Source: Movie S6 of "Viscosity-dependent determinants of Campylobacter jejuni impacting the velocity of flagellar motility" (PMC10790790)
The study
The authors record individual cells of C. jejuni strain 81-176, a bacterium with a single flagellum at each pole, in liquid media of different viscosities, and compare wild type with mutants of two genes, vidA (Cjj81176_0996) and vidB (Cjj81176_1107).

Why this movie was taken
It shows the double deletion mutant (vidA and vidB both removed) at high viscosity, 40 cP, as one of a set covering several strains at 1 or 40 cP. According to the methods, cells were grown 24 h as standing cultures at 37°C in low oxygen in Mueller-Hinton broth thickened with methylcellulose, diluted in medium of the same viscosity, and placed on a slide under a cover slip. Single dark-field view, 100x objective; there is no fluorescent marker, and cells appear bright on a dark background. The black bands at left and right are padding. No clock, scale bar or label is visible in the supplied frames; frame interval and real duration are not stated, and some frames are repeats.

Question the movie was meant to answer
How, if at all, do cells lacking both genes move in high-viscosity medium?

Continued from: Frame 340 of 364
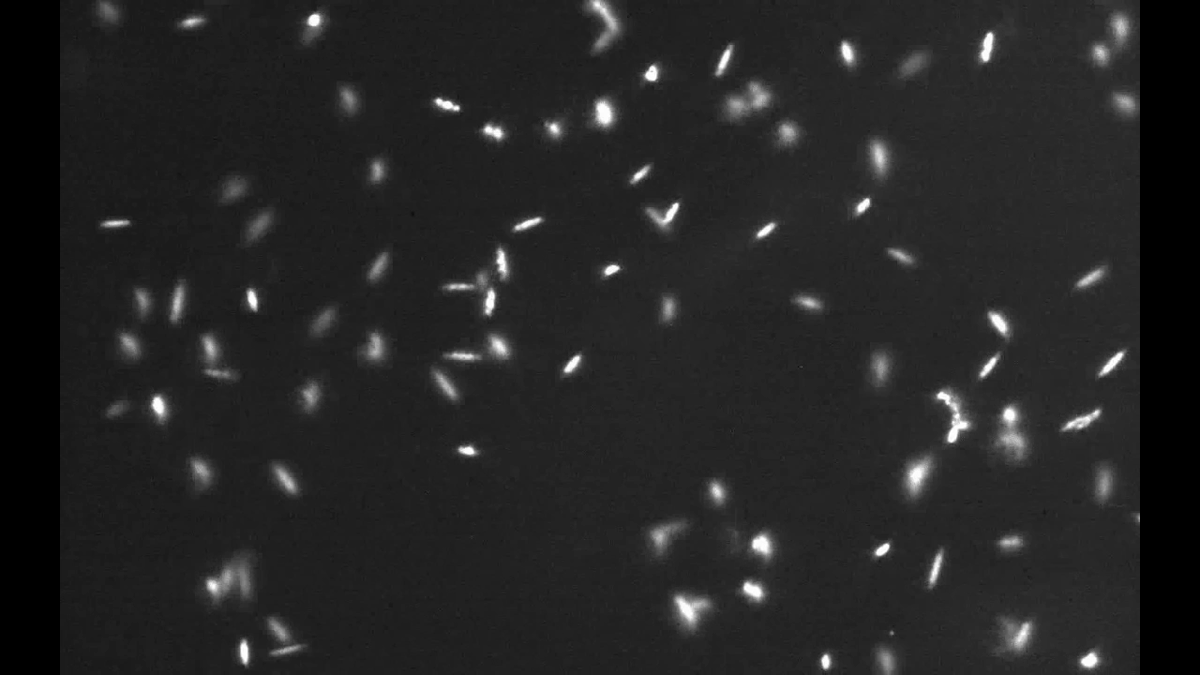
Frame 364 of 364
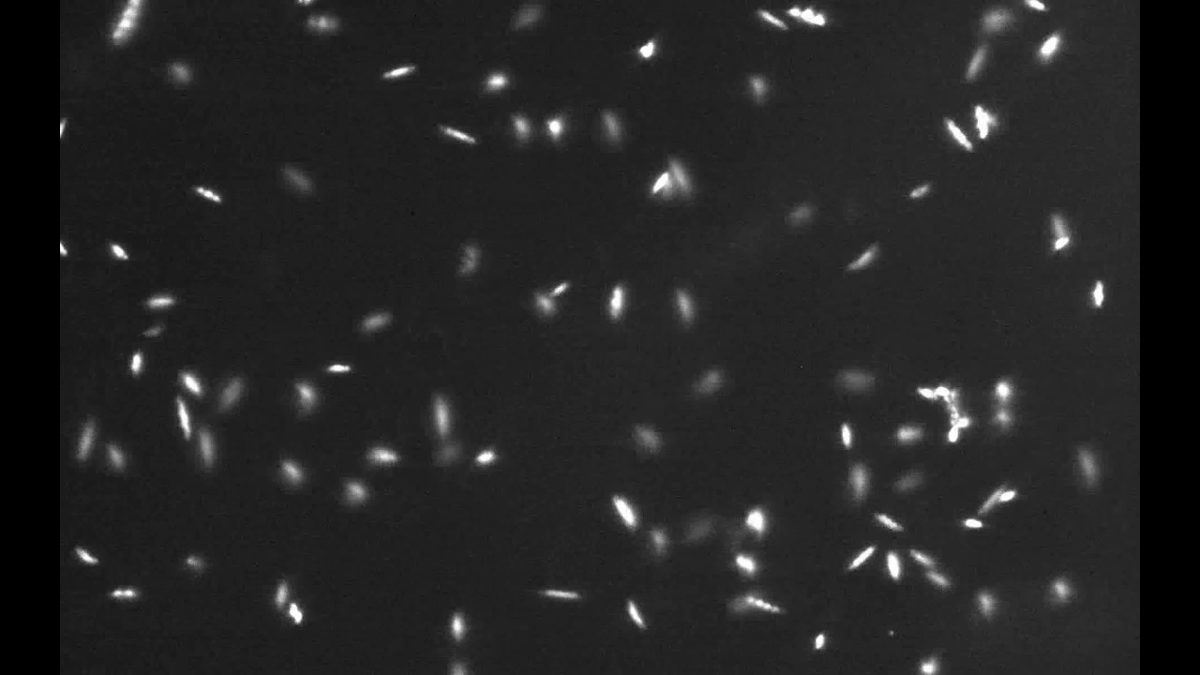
The double mutant is still swimming as the movie ends, and weak propulsion can be as steady as strong propulsion. Below the stuck clump, a slim rod swims away on a straight diagonal for at least five body lengths with its tilt unchanged. It probably began among several nearly parallel rods beside the compact pair. It passes close to the slow, short bright rod I noted before, which heads the other way and covers about four of its own, shorter lengths, curving gently. The nearby compact bodies drift only about one short-rod length, in another direction, so flow explains neither path. The short rod lies nearly flat and mostly sharp, which weakens my suggestion that tilt hid its motion; one working flagellum, low motor torque or drag near glass remain possible.

Together, these cells show that runs, probable reversals and pauses persist at 40 cP without vidA and vidB. Whether speed, reversal rate or the motile fraction is altered needs wild type and 1 cP for comparison.

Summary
*Campylobacter jejuni* carries a rotary motor and helical flagellum at each pole. From other work, the leading filament wraps around the body so that both push the same way, and motor switching exchanges the leading and trailing poles (PMC7332011). The filaments are not resolved here, so flagellar behaviour is inferred from cell movement. Times are frame numbers because real durations are unknown; every third frame repeats the one before.

By frame 46, most separate rods lacking vidA and vidB had changed position, while a stuck clump stayed fixed and compact bodies mostly crept. Sustained runs followed: seven to eight body lengths by frame 157 and about nine by frame 307. Neighbouring cells differed in speed (frames 74–88, 340), and one long rod near the lower edge, idle until about frame 118, then swam away and was the long runner of frames 130–157. Rods backed up without turning from as early as frames 65–103 and repeatedly up to frame 292, probably by motor switching. Opposing paths continued to frame 364, where fast and slow swimmers passed each other. The population showed no obvious overall gain or loss of motility.

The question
Yes, cells lacking both genes swim at 40 cP. They make directed runs along their own axes, with pauses and probable reversals, at widely differing speeds. The movie answers clearly that they move: opposing paths past a fixed clump exclude bulk flow (frames 64–79, 307–319), and long runs exclude Brownian motion (frames 130–157, 292–307). It answers only partly how they move. Back-and-forth motion is best seen in frames 65–103 and 157–292, but flagellar wrapping and motor rotation are invisible. Alone, this movie cannot show whether deletion changes speed, reversal rate or motile fraction. In the companion wild-type movie at 40 cP, tracked in-focus rods were faster and more uniform: a median of about 0.5 body lengths per frame against 0.4 here, with almost none idle against about one in ten. Back-and-forth turns occurred in both. The same mutant at 1 cP was slower still, about 0.13. These comparisons are tentative: one movie per condition, frame intervals unstated and assumed equal, and mutant cells spread over more depths.

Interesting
1. Reversals appear unsynchronised: in frames 224–257 a long rod and a thick rod backed up on different schedules, and a shorter rod had shuttled on its own in frames 65–103. Each cell's chemotaxis signalling may set its own switching. I am confident of the back-and-forth motion, less of its cause. Timed tracking of cheY and double-mutant cells, with labelled filaments, would test this.

2. Propulsion may stop for long periods and return: the lower-edge rod only crept from the start to about frame 118, then swam until at least frame 157. Opposed flagella, stalled motors or surface attachment could explain it. I am confident that it is one cell, as it can be followed throughout, but not of the cause. Labelled flagella, imaged away from glass, would separate these.

3. Length does not simply set speed: a rod nearly twice the usual length outpaced a short one (frames 319–340). Motor output or flagellar coordination may vary between cells. I am confident of this contrast, not of a population trend. Three-dimensional tracking with cell length and flagellar number measured, in wild type too, would test it.

